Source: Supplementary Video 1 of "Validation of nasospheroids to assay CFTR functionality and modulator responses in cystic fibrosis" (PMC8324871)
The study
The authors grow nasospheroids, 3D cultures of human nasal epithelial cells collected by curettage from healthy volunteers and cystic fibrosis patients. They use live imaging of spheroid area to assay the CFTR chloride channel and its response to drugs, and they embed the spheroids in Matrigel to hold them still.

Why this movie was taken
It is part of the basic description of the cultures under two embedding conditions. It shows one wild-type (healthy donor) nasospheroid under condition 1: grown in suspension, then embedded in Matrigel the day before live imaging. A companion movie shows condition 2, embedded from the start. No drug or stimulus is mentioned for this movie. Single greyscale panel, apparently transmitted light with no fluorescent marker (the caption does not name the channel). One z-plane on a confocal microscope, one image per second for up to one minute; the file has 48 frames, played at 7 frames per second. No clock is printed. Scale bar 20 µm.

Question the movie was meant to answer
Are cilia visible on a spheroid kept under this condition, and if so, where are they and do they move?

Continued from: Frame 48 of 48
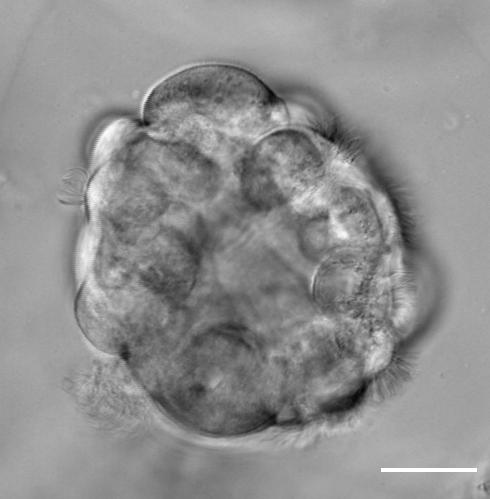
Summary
This healthy-donor nasospheroid is an epithelial ball about 75 µm across, with cells surrounding a probable lumen. Several cells carry outward-facing cilia, so their apical sides face the surroundings; smooth cells between them show none in this plane. Dynein normally slides axonemal microtubules to bend airway cilia and move fluid.

Cilia changed posture from the first second to the last, about 47 s. The sparse far-side group alternated between outstretched strands, pointed loops and hooks, often with neighbours bent differently, while fans on the opposite flank opened and thickened. Such reversals over fixed roots make active beating the best explanation. From the first seconds to the end, particles drifted along the upper ciliated flank at roughly 1.5–4 µm/s in the same general direction, so that region is fluid.

The spheroid neither turned nor visibly swelled, but it trembled by a few tenths of a micrometre while nearby debris stayed still, probably because its cilia tug on it. Matrigel may restrain it, although small healthy nasal spheroids can also beat without spinning when not embedded (PMC5364668). With no stimulus mentioned and a short recording, stable size does not test CFTR.

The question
Cilia are visible on the outer surface: along one flank and its lower corner, beneath the spheroid, and in a sparse far-side group. They move. The far-side group is looped in frame 1, hooked and straight together in frame 7, outstretched in frame 16, partly straight and sharply bent in frame 34, and hooked above gently arced strands in frame 48, while its cell stays put. A blurred spot beside the domed cell also changes in place and may be another ciliated patch out of focus. The tangled tuft at the lower edge moves little more than the cells do, so it cannot be counted as beating cilia; mucus, shed material or immotile cilia are possible.

The movie therefore answers clearly that external cilia are present and moving, but only partly where all cilia are. No beating is detectable in the probable lumen in this plane, where the texture changes no more than cell interiors, but other depths remain unseen. One image per second cannot give beat frequency, stroke or coordination.

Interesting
First, apical sides face outward in several cells. Nasal spheroids from brushings can show this polarity around a fluid lumen (PMC5364668), whereas nasal organoids in another protocol had cilia facing the lumen (PMC7349680). If CFTR lies on the outward faces, secretion there would enter the surroundings rather than the lumen, which could weaken or reverse a swelling readout. Outward polarity of the ciliated cells is nearly certain; the consequence is a guess. Staining CFTR, acetylated tubulin and ZO-1 through the whole spheroid, then comparing forskolin responses with polarity, would test it.

Second, particles drift beside a spheroid embedded in Matrigel, so liquid surrounds at least part of it. Cilia may have cleared or maintained this space, or the gel may have set unevenly. The flow is certain, its source uncertain. Tracer beads with and without a dynein inhibitor, plus cilia-free spheroids, would help.

Third, the trembling may carry the beat rhythm. Within single images the spheroid sways sideways about three times from top to bottom. If each image is scanned downward in a second or less, it sways at least about three times per second, which would fit forcing by cilia that in healthy nasal spheroids beat near 9 Hz (PMC5364668). This is a guess with moderate confidence, because the scan time is not given. Imaging above 100 frames per second would measure sway and beat together and show whether neighbouring cilia keep phase.

